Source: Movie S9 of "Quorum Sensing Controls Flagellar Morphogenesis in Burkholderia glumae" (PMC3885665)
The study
The authors compare wild-type bacteria (BGR1) with quorum-sensing mutants at 28°C and 37°C, examining flagellar gene expression, flagella by electron microscopy, and the movement of individual cells.

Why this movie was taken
It is one of a set of twelve clips of single-cell movement across strains and temperatures. The strain is BGS2, a tofI::Ω mutant lacking the enzyme that makes the quorum-sensing signal C8-HSL; here 1 µM C8-HSL was added to the soft agar plate. Cells were grown for 20 h at 37°C on 0.3% soft agar, sampled from the motility ring and observed in LB broth. The caption does not say which region of the ring was sampled. Single panel, phase contrast, 40× objective, no fluorescent marker; bacteria appear as dark rods on grey. Clips are stated to last 30 s in total (448 frames here, so roughly 15 frames per second if played in real time). No clock or scale bar.

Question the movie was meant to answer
Do individual tofI mutant cells supplied with C8-HSL at 37°C move, and if so, in what manner?

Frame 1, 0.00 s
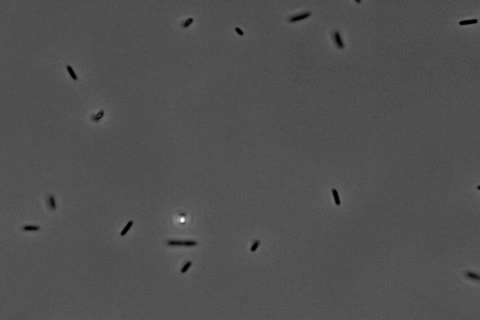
These are single cells of Burkholderia glumae, a rod-shaped rice pathogen that swims with rotary polar flagella driven by ion flow across the inner membrane. From earlier work in this species, TofI makes C8-HSL, which accumulates with density and binds the receptor TofR. The complex switches on qsmR, and QsmR activates flhDC, the master regulator of flagellar genes. BGS2 cannot make the signal but should still sense it, so 1 µM C8-HSL tests whether the missing signal alone limits motility at 37°C. Because flagella must be transcribed and assembled, any rescue would have been built during the 20 h on the plate, not during this clip.

The cells are now dispersed singly in LB, with no rafts or clumps, so each can be judged alone. Most are short rods; one, about twice as long with a faint central gap, is probably close to dividing, suggesting recent growth. Sharp, blurred and foreshortened rods lie together, so cells sit at different depths and tilts, and some are probably suspended free of the glass.

A single frame cannot show swimming. The test is whether cells make sustained, directed runs or merely jiggle by Brownian motion or drift together with the fluid.

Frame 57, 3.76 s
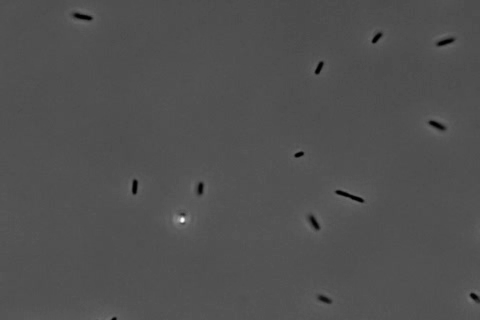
The cells are actively swimming, so these C8-HSL-fed tofI mutants carry working flagellar motors at 37°C. Fluid flow cannot explain it: two rods glide down side by side while another climbs, and rods mostly travel along their long axes. Normal-length cells reach about five body lengths per second if playback is real time, far beyond Brownian jiggling.

Several cells also turn back along their own axis, as other polar swimmers do when their motors switch rotation. One runs down at about four body lengths per second, stops near 1.1 s and backs up at only about one, later turning and climbing faster. The shortest cell swims about 2 s, stops near 2.5 s and heads back, by reversal or a tight turn. The long cell runs early, slows from about 2.1 s, and by the end is backing out the way it came, its axis tilted by only about 30°. Its constriction now looks like a flexible kink, supporting the earlier guess of a dividing pair.

Flagella are invisible here. This fits signal-rescued flagellation, but only the untreated mutant clip can show that C8-HSL caused it.

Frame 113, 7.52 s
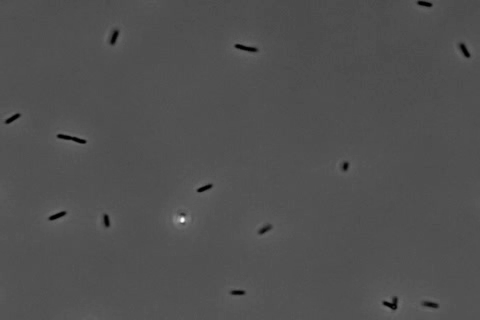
The supplied mutants keep swimming in sustained runs, so their motors are working steadily and not in brief bursts. The long cell holds the course it took on reversing: it travels nearly straight for about 3 s at close to three of its own lengths per second, in step with a shorter rod, then makes almost no net progress in the last 0.6 s. A constricted cell that swims well with either end leading probably pauses because its motors stop or switch, not because its two halves push against each other.

Another rod swims down, stops near 4.4 s, tips nearly end-on so that its centre shines, then leaves upward at less than half its earlier speed. Tipping hides which pole leads, so it may have reversed or turned over in depth. Its neighbour instead bends smoothly onto a new course, carrying on opposite to the long cell, again against bulk flow. The smallest cell covers less ground while blurring and sharpening, probably swimming partly in depth.

Crossing cells separate without sticking, consistent with free, planktonic swimmers passing at different depths.

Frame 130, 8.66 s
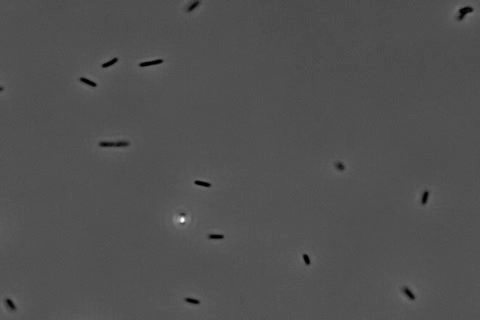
The swimmers change direction in at least two ways, and the clearest case now is reversal. The rod in mid-field creeps one way along its axis at about two body lengths per second, stops near 8.3 s, then backs out at nearly five without swinging its body around. In other polar swimmers, switching flagellar rotation does this. A nearby rod instead bends smoothly through some 60° while speeding up, perhaps by drag near the glass.

The constricted cell, nearly stalled at first, restarts gradually, but back the way it came and with its axis shifted by only about 10°. Its stop was therefore probably a second motor reversal and not a simple pause. The other long cell accelerates in the opposite direction, so both are self-propelled.

Two rods cross at about 8.26 s: one continues, while the other slows and reorients sharply. They separate, but a brief collision is possible, so not every turn need be a motor switch. The smallest cell swims up, turns back near 7.9 s, then goes nearly end-on and stalls, consistent with pitching in depth.

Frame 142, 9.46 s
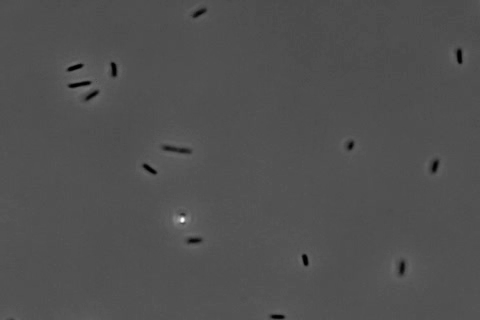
Individual motors are switching independently: several cells reverse within the same second, but at different moments, so neither flow nor a shared stimulus explains it. The small rod at lower right ends almost where it began, yet in between it swam just over one body length and backed out at about 9.0 s. The upright rod on the right runs until about 9.2 s before starting back. Both return at less than half their outbound speed of five to six body lengths per second. Meanwhile the long rod, the constricted cell and a rod near the lower edge run on without turning.

Among the cells near the long rod, one swings through roughly a right angle in about 0.13 s as the long rod passes. This could be contact, or a post-reversal flick as in some other polar swimmers.

The uppermost cell stops, tips end-on, then lies down and swims off, so its brief bright centre reflects orientation, not damage. The overlapping pair at the upper right separates and one darts away, making firm adhesion unlikely.

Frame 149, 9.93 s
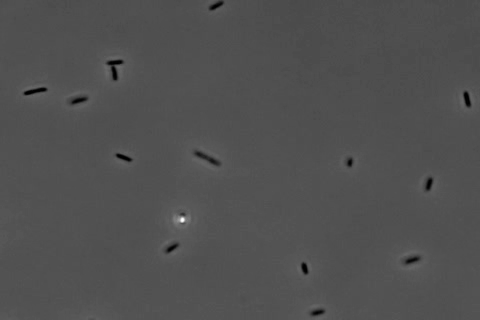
Most cells are now in the run phase, while a few reorient with little forward travel, so propulsion and turning are separating cell by cell. The upright rod that darted from the overlapping pair runs on down the right edge at about six body lengths per second, while the long rod crosses at about four on a nearly perpendicular course. The upright rod that turned back earlier retreats at only about two. The constricted cell makes about two and a half of its own lengths per second while veering. The smallest cell holds position until about 9.7 s, then sets off, consistent with a motor resuming after a pause or a reversal. The apparent halt of every cell at 9.53 to 9.60 s is a repeated frame, not a shared pause.

A rod at lower right swings through roughly 65° in under half a second while advancing less than one length. That is too large and steady for thermal rotation, so it is probably an active turn or a rotation driven by drag near the glass.

At upper left, an upright rod rocks almost in place, starting before its neighbour reaches it. Contact therefore did not start the rocking; weak thrust or a loosely held pole could explain it.

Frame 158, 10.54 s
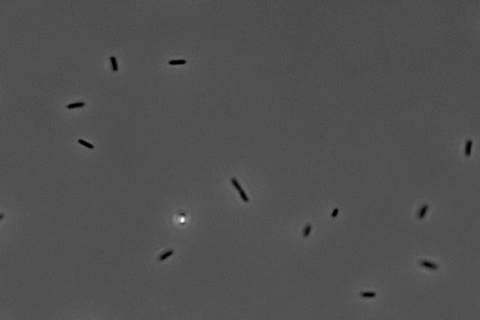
The supplied mutants are mostly mid-run, and now the smallest cell also holds a steady run. It covers ground about as fast as the full-length swimmers throughout the interval and sharpens as it goes, so it has probably levelled into the focal plane; its earlier poor progress was not a weak motor. The small rod at lower right, which had backed out slowly since its 9.0 s reversal, reverses again near 10.0 s and swims up at over six of its own lengths per second. One cell can thus alternate fast and slow legs as it reverses.

The horizontal rod at upper left pulls clear of its upright neighbour at about six body lengths per second, so the two were not stuck. The neighbour swings roughly 50° as the rod leaves, then recovers within 0.1 s, suggesting a push by contact or by the flow around the swimmer. Later it advances about half a length, which weakens my idea of a held pole and favours weak or interrupted thrust.

The constricted cell runs along a smooth curve, turning nearly 30° with its two halves slightly kinked.

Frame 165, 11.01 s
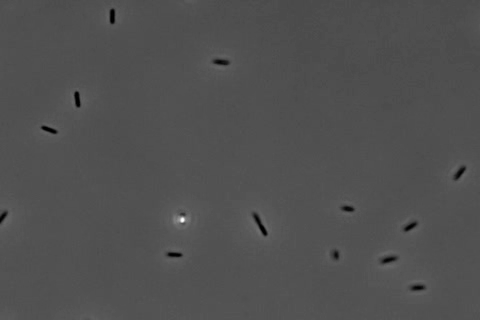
The swimmers switch again between runs, turns and reversals, each cell on its own schedule. The upright rod at upper left, apparently the one that rocked in place, now straightens and runs about three body lengths, reaching full speed within about 0.1 s. That favours interrupted thrust over a weak motor or a held pole.

A rod below it does the opposite, swinging through more than 100° in about 0.3 s with almost no travel. Its nearest passing neighbour stays about two lengths away, and thermal rotation is usually too slow, so flagellar torque probably turns it.

The rod near the right edge veers, halts at about 10.9 s, then starts backing out along its axis, probably a motor reversal. Beside the smallest cell, another rod turns nearly 80° without slowing. Others curve with opposite handedness, which could reflect forward versus backward swimming near glass, as in other polar swimmers, or proximity to different surfaces. The smallest cell keeps full speed while blurring, probably leaving the focal plane.

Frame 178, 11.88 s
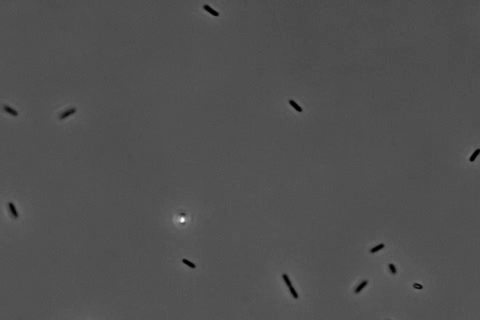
Close passages leave most runs intact, so these supplied mutants probably meet without adhering. A short rod runs across a slower neighbour at about 11.6 s; both are sharp enough that they may have touched, yet the neighbour holds its speed and heading, and the runner continues at about six body lengths per second.

The smallest cell also keeps full speed past another rod and swims out of view. That rod had begun turning beforehand, but it almost stops during the encounter and then swings back about 30°. Its motor may have paused, or contact or local flow may have disturbed it. A brief slowing of all the swimmers near 11.3 s is probably a repeated frame.

The rod at the right edge keeps backing out along its axis, strengthening the reversal reading, but at under two body lengths per second, against about five before it turned. Its thrust therefore depends on which way it swims. The lower-right rod tips, flattens and tips again with little travel, showing reorientation without a sustained run. The constricted cell now runs almost straight at about two and a half of its own lengths per second, so its constriction does not prevent efficient propulsion.

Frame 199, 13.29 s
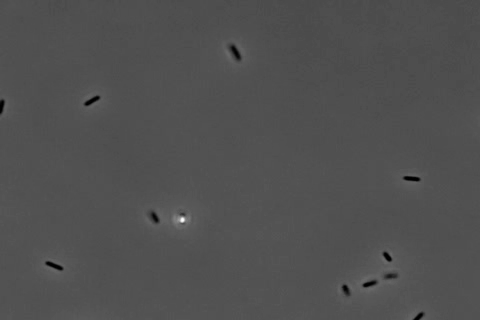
The supplied mutants again show that standing still is a temporary state. The rod at lower right that tipped repeatedly holds position until about 12.4 s, then levels and moves off at up to three and a half body lengths per second, back toward where it had come from, before slowing. Its motor therefore works, and its bright centre was again orientation. Beside it, a short rod goes down about one length, stops near 12.2 s and returns with its body keeping roughly the same line, probably another motor reversal. A third neighbour swings back and forth almost in place. These cells stay near one another yet move independently and never join, so this is not an aggregate.

Elsewhere, speeds range from about one to seven body lengths per second. The fast mid-field rod bends nearly 50° onto a level course as it sharpens, so it probably pitched back into the focal plane while steering. The uppermost rod curves the opposite way, more slowly. The constricted cell swims out of view still running, so whether it divides cannot be tested here.

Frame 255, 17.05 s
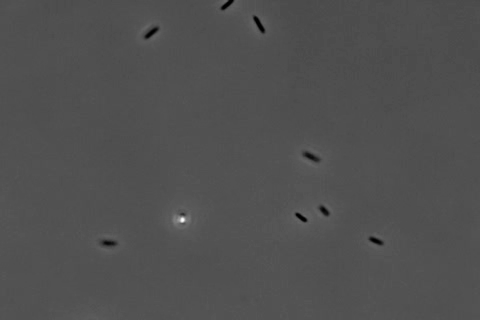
The cells sustain runs at very different speeds, and speed now clearly changes with direction in single cells. The left-edge rod advances, stops by about 13.8 s, then backs out along its axis about twice as fast, at nearly six body lengths per second. A rod on the right climbs at about two and a half, stops near 16.3 s, comes back down along its axis and curves away at about seven. Slow swimming therefore need not mean a weak motor.

A long rod enters from the left and runs nearly straight for over 2 s at about four and a half of its own lengths per second, overtaking a slower rod that heads the same way at only one to two. Both keep their headings after passing, so they do not adhere.

The rod beside the stationary bright spot makes a smooth U-turn, its body turning with its path, and the uppermost rod bends more gently in the same sense. Swimming near one surface could cause this.

Three crowded rods at lower right disperse within about 0.7 s. Afterwards the smallest remaining cell and a neighbour travel up and left while the uppermost rod goes down and right, again excluding bulk flow.

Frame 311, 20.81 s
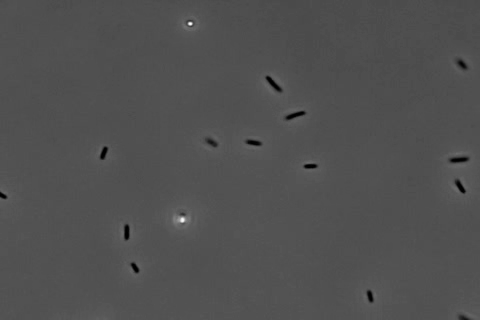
The supplied mutants again change speed when they turn back. The rod near the upper edge that crept at little over one body length per second stops near 18.2 s and backs out at nearly five. In mid-field the smaller rod also creeps at about one and a half, then near 20.5 s sets off the other way at over five. The long rod does the reverse: after its fast run to the upper edge it comes back along its axis at about half the speed, stalls near 18.0 s, then pivots within about one body length for over 2 s and ends nearly end-on with a bright centre. Its pole could be transiently held by the glass, or its thrust may be interrupted while it pitches.

Another long rod runs in from the top at about five lengths per second, stops near 19.6 s at the right, tips and pivots there. Two others cross the right half in steady runs at three to four, while one holds the opposite course at about two.

Three swimmers crowd near 18.9 s and separate. At lower left two rods overlap near 19.5 s and come apart, though I cannot tell which is which afterwards. Neither encounter shows lasting adhesion.

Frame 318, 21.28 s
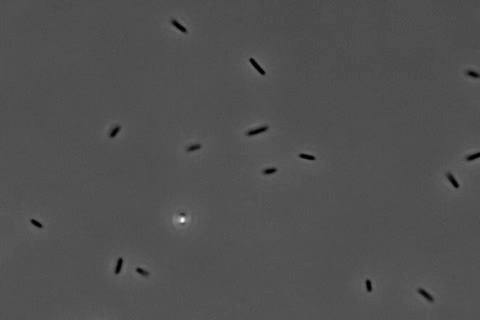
The swimmers now show that the cell body itself wobbles during propulsion. At mid-left, a short rod swings repeatedly between steep and shallow tilts, by about 50°, yet still advances at three to four body lengths per second. In other flagellated bacteria, the body counter-rotates against the flagella, and an off-axis thrust makes it trace a wide cone; that probably applies here. Near the bottom left, another short rod rocks similarly but gains only about half a length. Its rocking begins before an upright rod swims down beside it, so contact did not start it.

In mid-field, two short rods pass in opposite directions at about six and seven lengths per second, roughly a body length apart, and keep their headings, again excluding flow.

The end-on long rod tips flat by about 21.1 s, confirming that its bright centre was orientation. It shifts only about half a length, which toppling could produce, so a held pole versus interrupted thrust remains unresolved.

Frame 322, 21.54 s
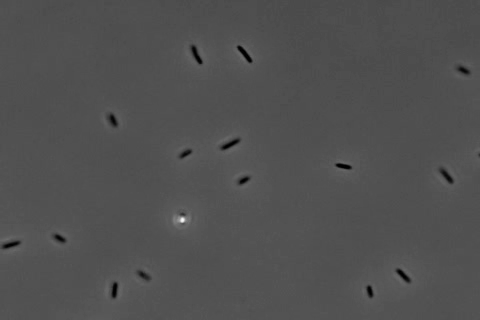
The cell bodies appear to roll as they swim, which strengthens the counter-rotation idea. The uppermost long rod shows it best: it is visibly bent, and its curve faces opposite ways in successive frames while its tilt rocks, yet it still advances at five to six body lengths per second. A stiff, curved cell rolling around its axis would look like this, as expected if the body counter-rotates against its flagella; flexing is possible but less likely with a rigid wall. Frames this far apart cannot give the roll rate.

The rocking rod at lower left keeps changing tilt with almost no net travel, even as the upright rod swims away at over five lengths per second, so the neighbour does not maintain it. The rod at mid-left instead swings about 65° mostly in one direction while still advancing at about three lengths per second, so here it reorients as it swims.

In mid-field, one short rod reaches about eight lengths per second while two rods run the opposite way at five to seven.

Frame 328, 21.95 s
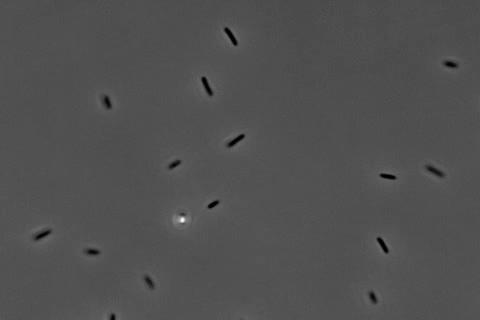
The wobble now accompanies both fast and slow swimming, so cell-body rotation probably turns continuously into very different amounts of travel. The bent long rod looks straight, then curves one way, the other and back again in successive distinct frames, while advancing about one and a half body lengths. If it is rolling rigidly, each flip needs at least half a turn in 0.07 s, so roughly seven turns per second is a minimum. Straight views fit a curved cell seen edge-on, but flexing would also pass through them. The lower-left rod keeps changing tilt just as quickly yet gains only half a length, so its motor is probably turning but poorly converted into thrust, or a pole is loosely held. The mid-left rod rocks back and forth while running at about three lengths per second.

The mid-field long rod, which had been running down at four to five lengths per second, stops near 21.6 s and starts backing up along nearly the same axis at about one. This is probably a motor reversal, and it slows the cell several-fold.

Two short rods reach six to seven lengths per second on diverging courses. The shared halt at 21.81 to 21.88 s is a repeated frame.

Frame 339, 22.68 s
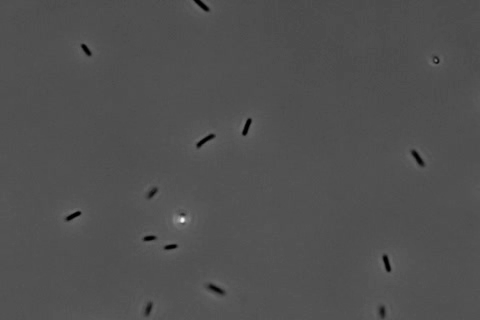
These supplied mutants now show several ways a run can end. The lower-right long rod swims up until about 22.1 s, hesitates, then backs down about one and a half lengths, its tilt shifting only about 30°, so a motor reversal is likely; unlike most, it returns almost as fast as it went. The mid-field long rod that reversed at 21.6 s keeps backing up slowly, at about one length per second. The left-edge rod instead runs at nearly six lengths per second until about 22.3 s, then stops abruptly and rocks in place while its neighbours swim on. Its thrust was probably interrupted, or a pole caught on the glass. The bent long rod first wobbles while descending, then swings almost 90° in 0.4 s while still advancing. Its nearest neighbour, the slow long rod, stays about a length away, so contact is unlikely to turn it.

The upper-right rod slows and tips end-on, pitching into depth.

Two short rods pass in opposite directions at about seven lengths per second without sticking; one had just skirted the stationary bright spot. The fastest swimmer leaves at about eight.

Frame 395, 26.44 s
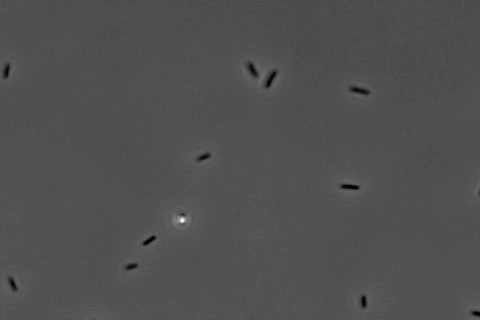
The supplied mutants keep propelling themselves at strikingly different but individually steady rates. Two similar-sized long rods creep upward for the whole interval at only about one body length per second, too persistent for Brownian motion, while another rod swims down toward one of them, again excluding drift. Both creepers were seen running at four to five before they turned back: one reversed near 21.6 s, the other stopped and pivoted after 19.6 s. Few flagella or a weak motor therefore cannot explain their slowness; swimming with the other pole leading, or drag near the glass, probably does.

The left-edge rod that stopped abruptly at 22.3 s resumes the same heading near 23.1 s at about four lengths per second, checks again near 24 s, then crosses mid-field at about five. Its thrust was thus interrupted, or its hold was temporary. The bent long rod runs down for about 2.5 s at roughly three, passes two crowded short rods and leaves on nearly the same course, so its curvature does not prevent a sustained run.

The end-on rod at upper right levels out and swims away, supporting a brief pitch into depth. Two touching short rods at lower left also separate.

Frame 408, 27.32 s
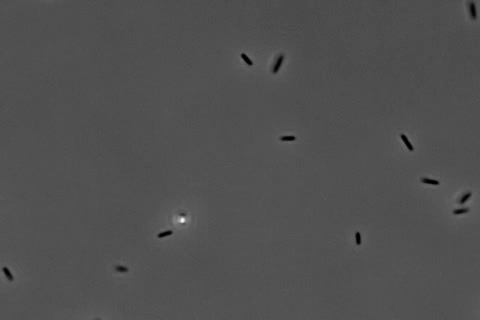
The supplied mutants again change speed on turning back, and the clearest case is the long rod at upper right. It creeps up and left until about 26.6 s, then runs down and right, back the way it came, at about five body lengths per second. Its axis swings some 40° in the process and it sharpens into focus, so it probably reversed while levelling. Its motor was strong all along.

At lower left, a short rod runs over one length, turns back near 26.8 s and retraces almost a length without swinging its body around, probably a motor reversal in the other sense: its return is much slower. Beside the bright spot, another creeps forward, then stops at about 27.05 s.

The smaller rod of the upper pair tips nearly end-on, flattens and pivots with little travel. Its partner still creeps at about one length per second in its slow mode.

Three others run steadily at about five to seven lengths per second. At the right edge, two rods linger less than a length apart; this interval cannot tell crowding from contact.

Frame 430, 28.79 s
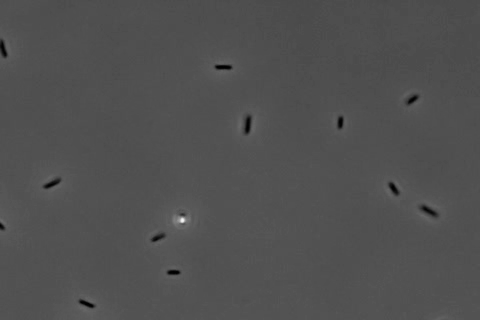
Reversal here restores speed. The larger rod of the upper pair, creeping since its reversal at 21.6 s, slows near 27.8 s and by 28.3 s is backing out at about five body lengths per second, its body never turning over. It has now swum fast, slow and fast again across two reversals, so its speed depends on which pole leads. In Pseudomonas putida, wrapping the flagella around the cell roughly halves speed after some reversals [PMC5711944], and the polar-flagellated Burkholderia relative Caballeronia insecticola wraps them when it reverses in narrow passages [PMC12820085]. Wrapping is a guess here, since flagella are invisible; nearby glass could also slow one direction.

Its smaller partner tips end-on, levels, then starts moving off sideways. The long rod at right runs at about five lengths per second, then slows and pivots as a shorter rod passes about a length away. A disturbance, another reversal or a coincidental pause could explain this.

The close pair at the right edge swims apart, so it was crowded, not stuck. The rod beside the bright spot rocks almost in place, while two others hold runs near 5.5 lengths per second.

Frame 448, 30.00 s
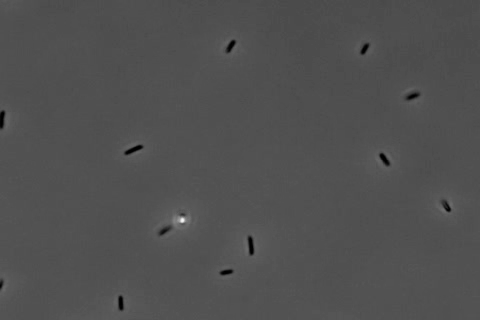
The supplied mutants end the clip still swimming, with thrust and steering varying from cell to cell. The larger rod that reversed earlier continues straight down at about five body lengths per second, so its faster mode after reversal is stable, not a brief burst. Its smaller neighbour instead swings well over 100° within about a second while advancing little more than one length. No cell is close enough to push it, so flagellar torque probably turns it.

The long rod at right creeps and levels, tips end-on near 29.6 s, then lies down on a steeper heading, suggesting that pitching in depth can reset direction. The rod nearby runs about two lengths, stalls and pivots, while the one beside the bright spot gains only half a length.

Overall, C8-HSL-fed tofI mutants at 37°C swim individually, with runs, pauses, turns and probable reversals. This is consistent with signal-rescued flagellation, but crediting C8-HSL still requires the untreated mutant, and comparing motility levels requires wild type.

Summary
Burkholderia glumae swims with rotary polar flagella. In earlier work, C8-HSL bound to TofR activates qsmR, and QsmR activates flhDC, the flagellar master regulator. tofI mutants lack the signal but should still sense it, so supplied C8-HSL could restore flagella during plate growth, before filming.

The mutants were dispersed singly at 0.00 s and clearly self-propelled by 3.76 s, with neighbours travelling in opposite directions. Fast runs covered about four to seven body lengths per second if playback is real time. Cells probably reversed near 8.3, 9.0, 18.2, 21.6, 22.1 and 28.0 s, usually switching between a fast leg and a slow one, while others turned smoothly or pivoted almost in place. Stalled cells often restarted: one rocking rod ran by 11.01 s, and another moved off after 12.4 s. Crossing or touching cells separated, showing no lasting adhesion. Around 21.3 to 22 s, cell bodies wobbled as they advanced, probably because they counter-rotate against their flagella. Cells were still swimming at 30.00 s. Cells came and went throughout, so no population trend can be read.

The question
Yes: the movie clearly shows that individual tofI mutant cells supplied with C8-HSL move at 37°C. They swim singly, in sustained runs broken by pauses, turns and probable reversals. Opposing paths at 3.76 and 21.28 s exclude bulk flow; the long rod's run of over 2 s before 17.05 s exceeds Brownian motion. The interval from 8 to 9.5 s best shows reversals, and 30.00 s shows a run persisting after one.

The manner is answered only partly, because flagella are invisible and cells leave focus. The movie alone cannot show that C8-HSL caused the swimming. The companion clips at 37°C support it: untreated BGS2 cells only jiggle, with a median net shift of about 0.2 body lengths in a second against about 2.4 here, and wild-type BGR1 cells shift about 2.1. One clip per condition, with untested frame rates, cannot say how complete the rescue is.

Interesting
1. Swimming is fast in one direction and slow in the other. In 21 of 25 tracked reversals that had at least one fast leg, speed changed more than twofold, typically between about five and two body lengths per second. One long rod swam at 4.4, then 0.8 for 6 s, then 4.6 (reversals at 21.6 and 28.0 s). The alternation is clear; its cause, perhaps flagellar wrapping or drag near glass, is uncertain, and wild type showed it in only three of seven reversals. Stained flagella filmed at high speed, near and far from glass, would test this.

2. A bent rod's curve flipped sides between frames as it swam (21.3 to 22 s), suggesting body rolling at seven or more turns per second. I am moderately confident; flexing is possible. Filming at several hundred frames per second would separate them.

3. A double-length, constricted cell swam at about two and a half of its own lengths per second (11 to 12 s), and earlier reversed twice, near 3.5 and 8 s, so probable pre-divisional cells may keep working, switching motors. The swimming is certain, the division stage a guess. Membrane and flagellar staining with longer tracking would show septation and which poles carry flagella.

